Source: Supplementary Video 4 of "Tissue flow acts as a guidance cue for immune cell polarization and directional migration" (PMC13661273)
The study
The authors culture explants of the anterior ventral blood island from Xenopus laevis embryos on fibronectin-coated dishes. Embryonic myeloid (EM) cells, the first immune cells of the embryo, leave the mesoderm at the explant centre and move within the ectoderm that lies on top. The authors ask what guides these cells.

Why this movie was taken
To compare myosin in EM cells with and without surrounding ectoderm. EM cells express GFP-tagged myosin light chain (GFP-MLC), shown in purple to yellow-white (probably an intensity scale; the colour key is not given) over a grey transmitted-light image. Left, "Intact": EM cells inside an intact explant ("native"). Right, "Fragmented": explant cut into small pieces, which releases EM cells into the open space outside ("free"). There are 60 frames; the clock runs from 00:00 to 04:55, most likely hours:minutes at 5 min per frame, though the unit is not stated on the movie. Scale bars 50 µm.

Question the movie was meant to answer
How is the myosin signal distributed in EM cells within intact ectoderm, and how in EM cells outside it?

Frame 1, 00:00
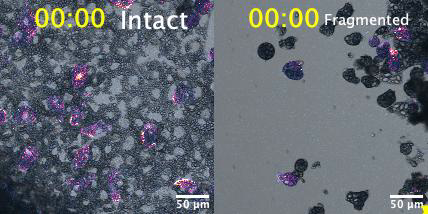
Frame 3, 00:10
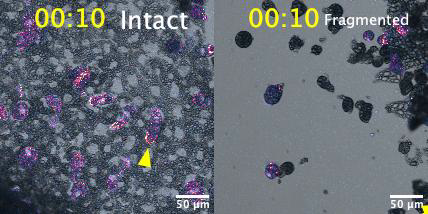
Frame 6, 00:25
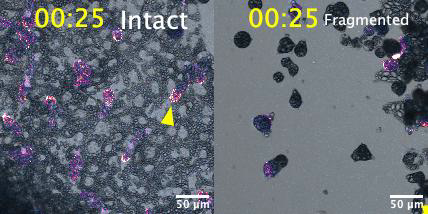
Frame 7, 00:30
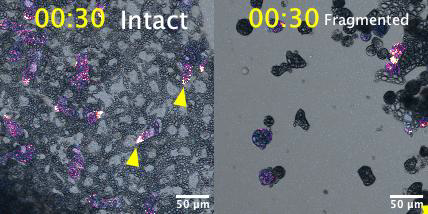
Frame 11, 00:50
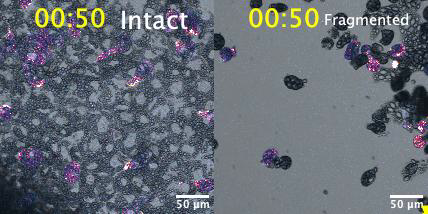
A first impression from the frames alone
Two free cells part after contact with narrow tails facing each other. Seen: the cells touch at 00:00. At 00:05, 00:10 and 00:15 they are apart by about 40-50 µm centre to centre, and each tapers to a narrow end that points at the other. Both shift further into open space. The notes mention tails but not this facing arrangement. Inference: contact may have turned each contact site into a rear (contact inhibition of locomotion), or a thin tether or late division bridge may link them. If contact sets the rear, free cells can polarise from a neighbour's cue without ectoderm. Contact inhibition of locomotion is established in other migrating cells, including fly hemocytes.

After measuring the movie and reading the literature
Two free cells travel together, narrow ends facing
One pair of loose frog embryo cells kept their narrow ends pointed at each other for about 15 minutes while travelling the same way and meeting again, which fits a lingering attachment better than repulsion, although no attachment was seen directly.

What decides this case, a visible bridge or a history before 00:00, cannot be tested here: frames are 5 minutes apart, pixels are 1.5 um, and the pair is already in contact at the start. A thread search was negative from 00:05 to 00:15.

Beside the fragment, one pair of dark, unlabelled cells does hold narrow ends toward one another. In 4 of 6 frames (00:05-00:20) both tips lie within 25 degrees of the line to the partner; the shape is plain in enlargements and debris stays put.

The story of parting is weaker. The distance between them changes by +12, +5, -8, -10 and +11 um, so they part, close, meet tip to tip at 00:20 and part again. Cell A moves away from B in 5 of 5 steps, but B moves sideways or toward A in 5 of 5. This is a leader and a follower. Contact inhibition predicts that both leave with the contact site as a rear; A partly fits (5-84 degrees off the rear), B does not (59-113). In fly hemocytes separation follows within minutes of microtubule alignment. Against my own reading, relative motion is about as large as shared motion in 3 of 5 steps, and no link was seen.

Video 3 gives two similar examples among labelled free cells. A two-lobed body (frames 127-129) becomes two small cells that part at 135-136 with long tails in line. It looks like a division, but the putative mother must have drifted about 125 um in one frame, so division is inferred. In the other, two cells of unlike brightness approach, touch at frame 218 and part at 219 with facing ends; one then trails a thread. So division is not required, and this second example also suits contact inhibition. Pulling on a bridge and re-approaching is known for cultured daughters.

Contact is not shown to orient tails in general. Just-parted pairs face in 1 of 9 cases against 3 of 78 without recent contact (p=0.23), a weak test that missed both visible examples. Facing among all close elongated pairs is 5 of 109 in Video 3 and 0 of 37 in Video 6, near chance.

The passages found in the source paper do not describe collisions, paired tails or division; figure images were unavailable. Verdict: the facing shape is real in one pair; parting is overstated; repulsion is not supported. A lingering adhesive or division link is likeliest (about 60%), with chance (20%) and contact inhibition (15%) still open.

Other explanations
1) Chance pose of two irregular cells, about 20%. For: one hand-picked pair; Video 3 close elongated pairs face (both <=30 deg) in 5 of 109 pair-frames, near the 2.8% expected, and Video 6 in 0 of 37. Against: 4 consecutive facing frames, though frames are not independent. 2) Contact inhibition of locomotion, about 15%. For: contact at the start, tips face it, A moves away in 5 of 5 steps with its tip at 5-84 deg from the rear, and the Video 3 pair at f218-220 touches and parts. Against: B goes sideways or toward A in 5 of 5 steps, its tip is 59-113 deg from the rear, they re-contact at f5; no contact-dependent excess (weak, 9 events). 3) Shared flow or drift, about 4%: debris and a round cell are static, but weakly attached cells could still be carried. 4) Segmentation or compression artefact, about 1%: shape plain by eye.

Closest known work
Nearest: PMC9730121 (opened, passages), review of abscission: daughters pull on the bridge while migrating apart and can move toward each other shortly before abscission. Same: in-line tails, brief re-approach. Differs: adherent cultured lines with marked bridges; here neither bridge nor division is seen for the main pair. PMC4398973 (opened, passages), fly hemocyte contact inhibition: contact, actin fibre linking the cells, separation about 2 min after microtubule alignment, repulsion. Same: embryonic immune cells that touch and part. Differs: ours is a leader and a follower that re-contact. PMC10553821 (opened, passages): newborn mesenchymal daughters separate quickly and migrate. PMC3877381 (not opened, abstract): contact inhibition in Xenopus neural crest. Left as new: only that such pairs occur among free Xenopus embryonic myeloid cultures.

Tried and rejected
Auto-threshold segmentation mis-assigned or merged cells in f1, f3, f4, f5; replaced by seeded watershed. Size as evidence for sisters: ordinary sizes. Thread search: negative f2-f4, positive only f5. Close-pair null: main movie 4 pair-frames, 1 facing, which is this pair at f2, so the detector finds it in 1 of its 4 facing frames. Just-parted versus no contact in Video 3: p=0.23, both <=45 deg odds ratio 1.09; it missed both by-eye examples, so this null does not count strongly. Video 3 f140 hit: an approaching neighbour of a bright branched cell, not a parting pair. Hits at f168 and f202 not checked by eye.

